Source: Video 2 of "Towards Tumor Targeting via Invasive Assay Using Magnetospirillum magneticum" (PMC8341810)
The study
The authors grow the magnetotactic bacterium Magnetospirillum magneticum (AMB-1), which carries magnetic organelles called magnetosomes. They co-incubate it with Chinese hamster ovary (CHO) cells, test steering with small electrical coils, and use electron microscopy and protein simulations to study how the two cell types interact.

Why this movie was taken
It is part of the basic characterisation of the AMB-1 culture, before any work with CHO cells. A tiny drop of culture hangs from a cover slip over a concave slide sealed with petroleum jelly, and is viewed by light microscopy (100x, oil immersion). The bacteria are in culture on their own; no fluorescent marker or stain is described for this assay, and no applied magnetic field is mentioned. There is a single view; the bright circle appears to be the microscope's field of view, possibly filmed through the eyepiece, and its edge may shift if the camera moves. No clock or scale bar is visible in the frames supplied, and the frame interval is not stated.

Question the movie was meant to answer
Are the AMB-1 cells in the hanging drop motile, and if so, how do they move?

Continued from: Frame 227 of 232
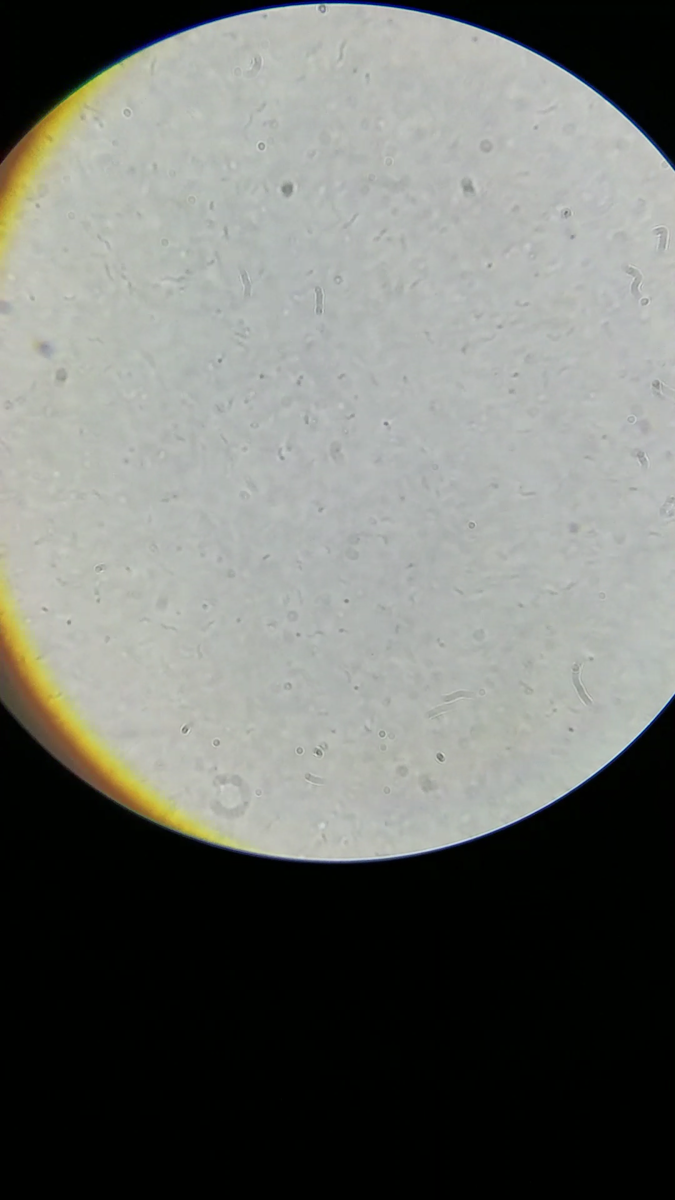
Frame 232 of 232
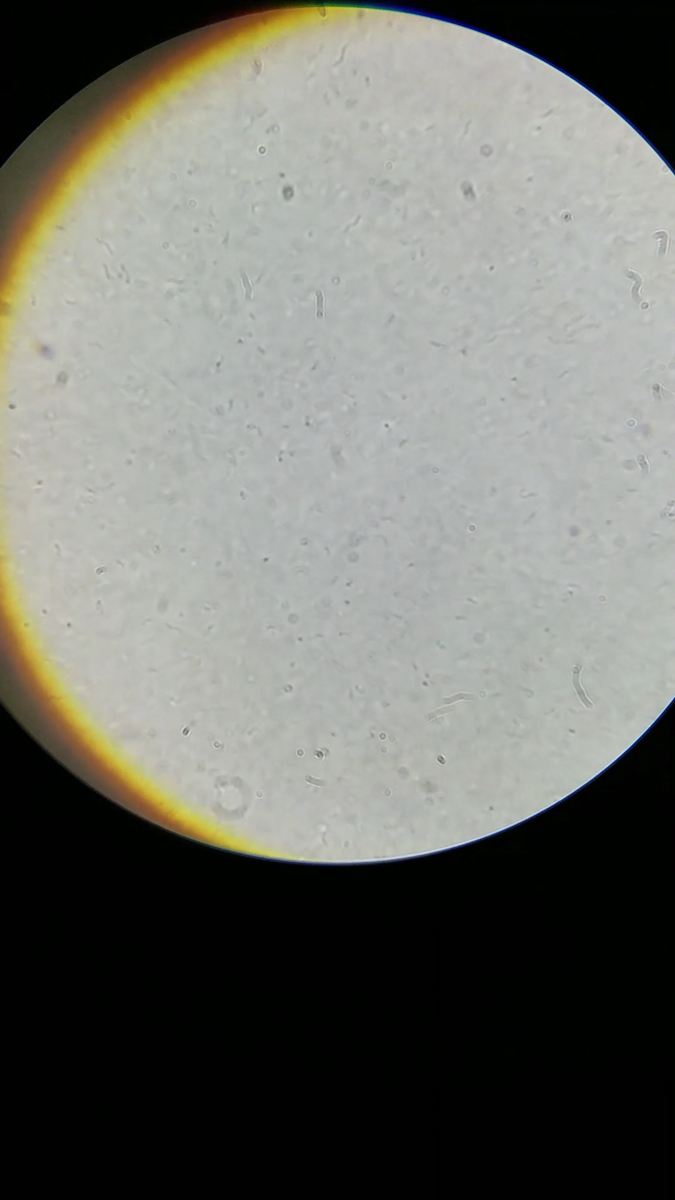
AMB-1 cells are still swimming as the movie ends. On the far side of the drop, a faint rod moves straight past a fixed short filament, about two and a half body lengths in five frames, while a slender rod in the upper near side continues along its own axis.

Other cells are still exchanging near the fixed bodies. A compact dark cell appears just above a large dark round body in the upper drop within about two frames, then stays there. It probably came into focus or tilted end-on, perhaps with brief contact; I see no approach path that would make it a swimming run. Beside the left paired filament, a horizontal wavy form fades almost in place, while its steeper wavy neighbours persist with altered outlines. In the lower drop, the compact dark residents barely move.

The filaments keep their spacing, so bulk flow has not explained the movement at any stage. Overall, the culture is motile: many cells make straight runs along their body axis in many directions, a few reverse without turning, and others rest near the cover slip for a time. Cell axes remain mixed, as expected if no strong field is aligning them.

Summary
AMB-1 swims by rotating a flagellum at each pole, while its magnetosome chain passively orients the cell and oxygen sensing biases its travel; this is known from other work, and flagella and magnetosomes are not resolved here. The unstained movie, timed only by frame number, shows a mixed population. From frame 1 to 232, thick filaments and several round bodies keep their spacing, probably attached to the cover slip. Past them, many slender cells swim straight runs in many directions: for example about four body lengths in frames 6–15, seven in frames 118–137, and seven by a wavy, helical cell in frames 191–214. Typical runs advance about 0.3 of a body length per frame, the fastest about 0.6. A few cells back up along their path (turning near frames 82 and 135). Other cells only wobble, tilt or bob in depth near the glass. One rod below the paired filaments stays flat until about frame 119, then tilts to a steep pose by frame 139 in nearly the same place, so some contacts act as pivots. Cell axes stayed mixed throughout.

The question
Yes, AMB-1 in the hanging drop is motile. More than two hundred straight runs of about three body lengths or longer can be followed across the movie, roughly ten times more than chance matching of unrelated cells would give. Where the body can be seen, it points within about 8° of the direction of travel (the median), as self-propulsion along the long axis predicts. Neighbours swim in opposite directions (frames 150–161), and slow cells show almost no net drift, so flow does not carry the swimmers. Reversals are rare within the short time a cell stays in focus, but a few are clear, matching the run-and-reverse swimming reported for Magnetospirillum [PMC11293504]. Not every cell swims, and I cannot give the motile fraction because many cells leave focus quickly. Without a scale bar or frame rate, speed in micrometres per second is unknown; 44 ± 14 µm/s was measured for AMB-1 in growth medium under a 4 mT field [PMC11293504].

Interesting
First, swimmers and residents share the drop, and some residents pivot or leave (frames 81–139). This could mean weak, reversible adhesion, perhaps relevant to how AMB-1 first contacts host cells. I am sure of the lingering, less sure of adhesion. Tracking dwell times on plain and coated glass, with flagella-less and killed cells, would test it.

Second, the filaments are far longer and thicker than the rods and persist from frame 1 to 232. They could be contaminants, undivided AMB-1 cells or chains. I am sure they differ from the rods, but not of their identity. Membrane and DNA staining, 16S in situ hybridisation and electron microscopy for magnetosomes would tell.

Third, runs go in all directions but with a slight excess one way (about 59% of them lie within the favoured half-circle, across both halves of the movie), while slow cells do not drift. A weak ambient magnetic field or an oxygen gradient could bias them; the cause is a guess. Stepping a known field, alongside a non-magnetic mutant and a controlled gas phase, would test it.

